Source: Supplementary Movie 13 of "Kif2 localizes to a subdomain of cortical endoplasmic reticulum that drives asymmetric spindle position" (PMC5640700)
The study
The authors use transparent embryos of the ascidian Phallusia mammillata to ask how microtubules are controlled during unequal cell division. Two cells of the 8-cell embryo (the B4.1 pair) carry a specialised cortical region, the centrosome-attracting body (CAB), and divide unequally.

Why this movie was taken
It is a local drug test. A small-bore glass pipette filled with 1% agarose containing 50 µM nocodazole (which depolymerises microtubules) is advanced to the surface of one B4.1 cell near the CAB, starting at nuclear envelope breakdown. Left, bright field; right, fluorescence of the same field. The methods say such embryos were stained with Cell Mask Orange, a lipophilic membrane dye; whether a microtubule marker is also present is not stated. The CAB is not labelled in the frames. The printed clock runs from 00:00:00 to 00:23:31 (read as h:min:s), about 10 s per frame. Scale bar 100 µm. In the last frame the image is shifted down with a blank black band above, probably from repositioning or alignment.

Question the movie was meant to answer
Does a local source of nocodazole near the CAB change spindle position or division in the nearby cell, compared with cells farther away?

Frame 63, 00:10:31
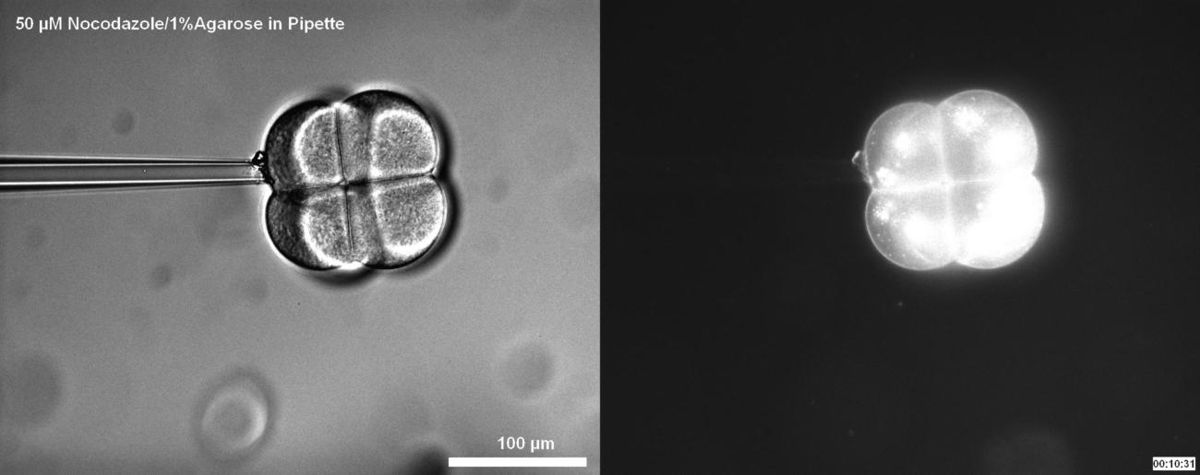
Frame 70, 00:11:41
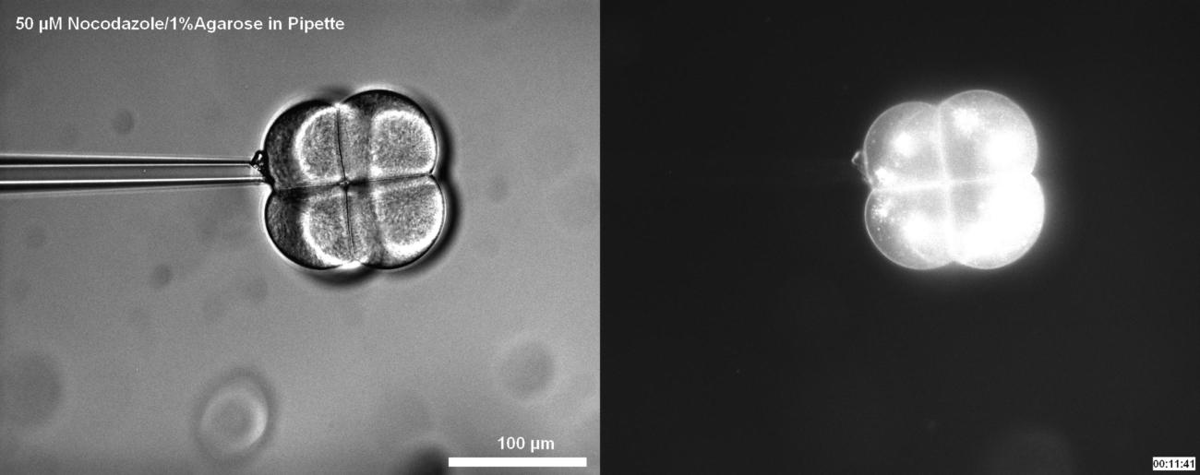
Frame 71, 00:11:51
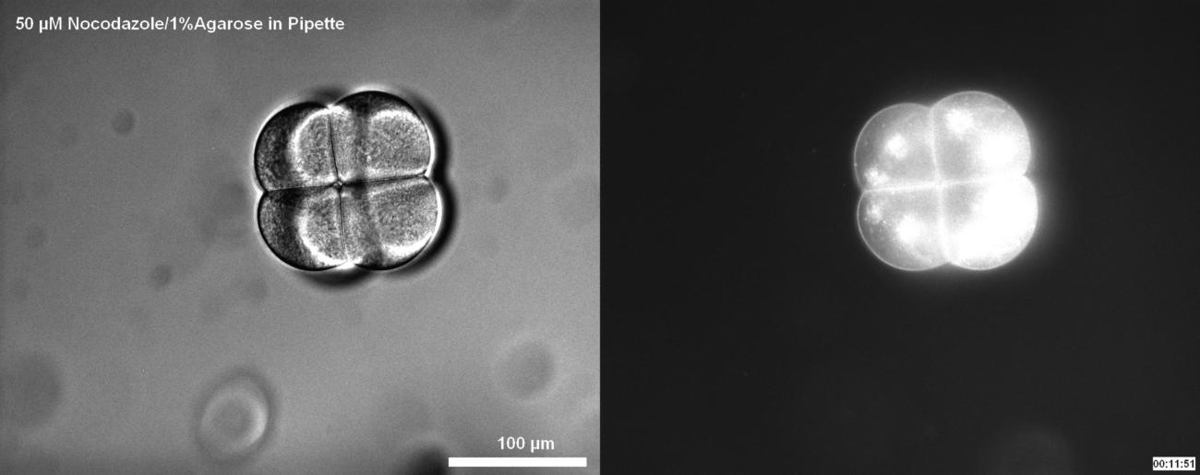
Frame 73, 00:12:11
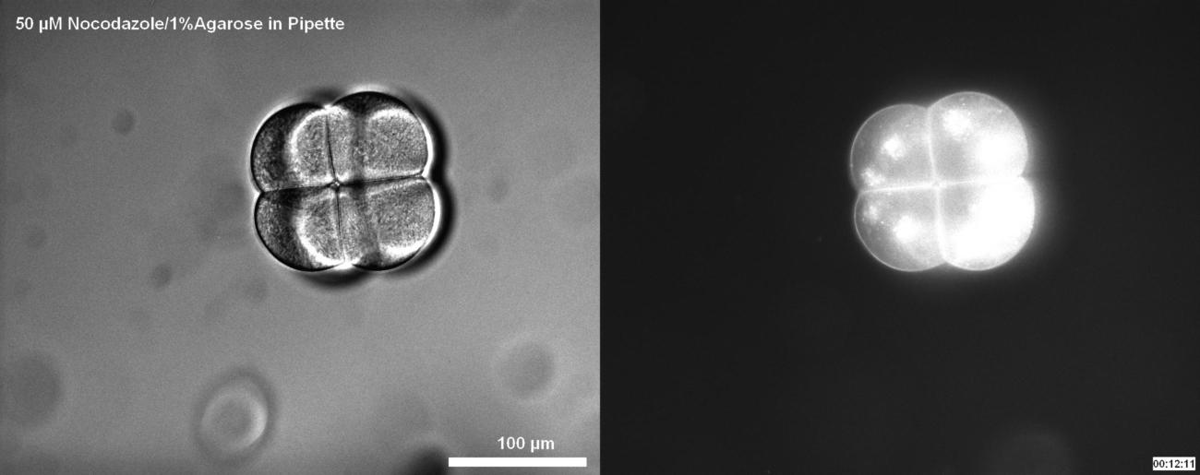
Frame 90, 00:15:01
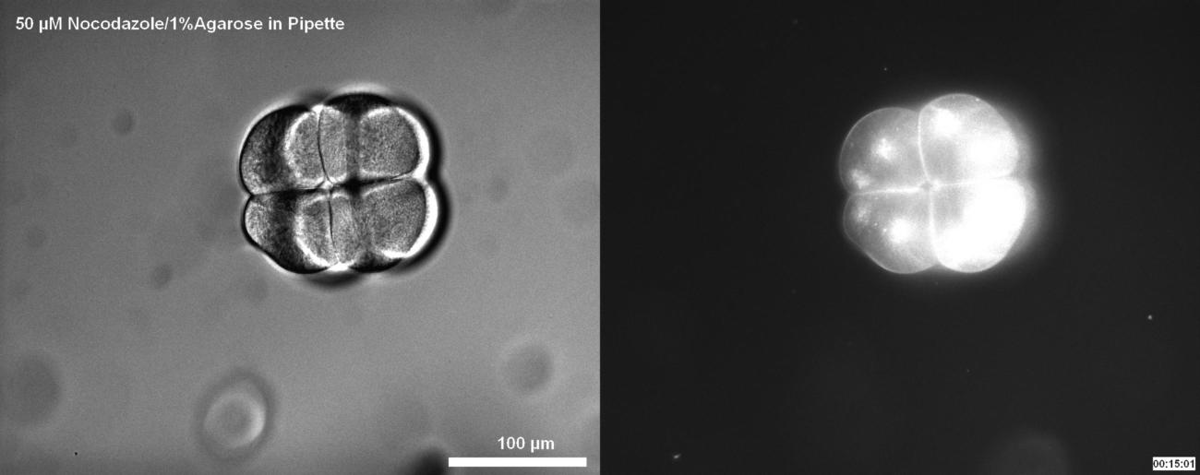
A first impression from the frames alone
The spindle that settles first belongs to the cell that furrows second. Seen in the frames: the exposed cell's pole reaches its plateau by about 10:31, while the sister's is still moving. Even so, the sister begins to flatten at 13:30 and is concave by 15:01, and the exposed cell is first clearly indented around 16:31. Pole separation also rises to 29-30 µm in the sister while staying near 28 µm in the exposed cell at 15:01. Inference: the early arrival is therefore not simply a cell cycle running ahead, because that would predict earlier furrowing. Residual drug could delay anaphase through the spindle checkpoint, weaken elongation or reduce furrow signalling. Pressure, furrow tilt and natural asynchrony remain possible.

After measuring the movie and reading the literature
Drug-side cell furrows two minutes late
In the one ascidian embryo filmed, the cell touched by a microtubule-drug pipette began to pinch in about 1.5-2 minutes after its untouched twin, but one of three drug-free embryos seems to show a similar lag, so the drug may have nothing to do with it.

What cannot be tested comes first. Neither cell shows its chromosomes, there is no DMSO-pipette movie, and there is one treated embryo. The cause of the lag is therefore open.

In the 8-cell ascidian embryo the two B4.1 cells are mirror twins: each draws one spindle pole to the posterior midline and cuts off a small daughter. Here one twin was touched with a nocodazole pipette until frame 70. The first reader noticed that it pinched in second although its pole moved furthest.

The lag is there, in 1 of 1 pair. Traced outlines show the untouched cell concave from 14.4 min and the treated cell from 16.6 min. At three matched depths the gap is 9-13 frames, 1.5-2.1 min, and the raw images agree. The embryo shifts when the pipette leaves at frame 71, before either furrow, so that shift does not create the gap.

Two other parts of the claim fail or weaken. Relative to the midline the treated pole is still advancing at 10:31 and levels off at 9-10 µm near 12 min, when its sister is also nearly level near 15 µm; only against the cleft does it look settled early. Nor does the treated spindle stay short: both separations are 29-30 µm at 15 min, and the treated one gets there first. That speaks against weakened elongation, within the limits of a 2D view.

Checkpoint delay is unlikely from published work: early Phallusia embryos do not delay mitosis in nocodazole (PMC7290841). What remains is slower furrow signalling from residual drug, pipette contact, tilt, or plain asynchrony. Of three drug-free embryos, two furrow almost together (Movies 1 and 7), which favours a drug or contact effect, and one (Movie 2, probably also Movie 5) appears to lag by about 1-2 min, which does not. These are readings by eye; automatic tracing of the controls failed.

The paper reports pole displacement, which this embryo shows. I found no statement on relative furrow timing in the passages read, and its 13 min panel precedes both furrows. Supplementary Fig. 8, on another cell, was read only as a legend. Worm mutants with centrosomes nearer the cortex furrow sooner (PMC7401816, abstract only), the opposite direction.

I commit to: a real lag in one pair; asynchrony or geometry about 55%; drug-slowed furrowing about 20%, the specific novel reading 15%. Anaphase timing in both cells, with DMSO pipettes and in 3D, would settle it.

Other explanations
(a) Spindle-checkpoint delay, about 3%. PMC7290841: early Phallusia mammillata embryos do not delay mitosis in nocodazole and their checkpoint proteins do not recognise unattached kinetochores. Caveat: bath drug, mostly from the 2-cell stage; not tested here.
(b) Residual local nocodazole or fewer posterior astral microtubules slowing furrow signalling, about 20%. For: right cell and right direction; the pole displacement shows that the drug acted; 2 of 3 controls are near-synchronous. Against: no anaphase marker, no pipette control, nearly 5 min between withdrawal and furrow, similar lag in 1 of 3 undrugged embryos, and no shortfall in final pole separation.
(c) Mechanical contact by the pipette, about 12%. The upper outline is dented at the tip up to frame 70 but smooth from frame 71, nearly 5 min before furrowing.
(d) Measurement artefact, about 5%. The shift at frame 71 precedes both furrows and the lag is similar at three depths. A furrow starting out of the imaged plane cannot be excluded and is counted in the best account.
(e) Other or mixed, about 5%.

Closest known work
Nearest opened: PMC7290841 (passages): same species, nocodazole, no mitotic delay in cleavage-stage embryos. Differs: bath drug, no comparison of furrow onset in sister cells. What is left as new is only a furrow-onset lag in one pair under a local drug source, cause unknown.
PMC5640700 (source, opened): pole displacement by local drug; no furrow timing found.
PMC5319837 (passages opened): division asynchrony between ascidian lineages; left-right twins not addressed in the passages returned.
PMC7401816 (abstract only): C. elegans mutants with centrosomes nearer the polar cortex accelerate furrow induction; opposite direction, no drug.
PMC8691831 (abstract only): geometry and polarity in ascidian unequal division; no sister furrow timing in the abstract.

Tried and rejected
Global mask and convex hull followed the halo. First pole track locked the lower posterior seed on the cleft membrane; reseeded in a check. Cleft template jumped at frame 71; replaced by a midline fit. Automatic outlines on Movies 2 and 7 were spoiled by text, compression noise, low contrast or a trace off the edge; in Movie 2 they show no clean onset in either cell, so they neither confirm nor deny the visual lag. I looked for a whole-half lead in the anterior cells and saw no clear one. Last searches found no report of this lag.

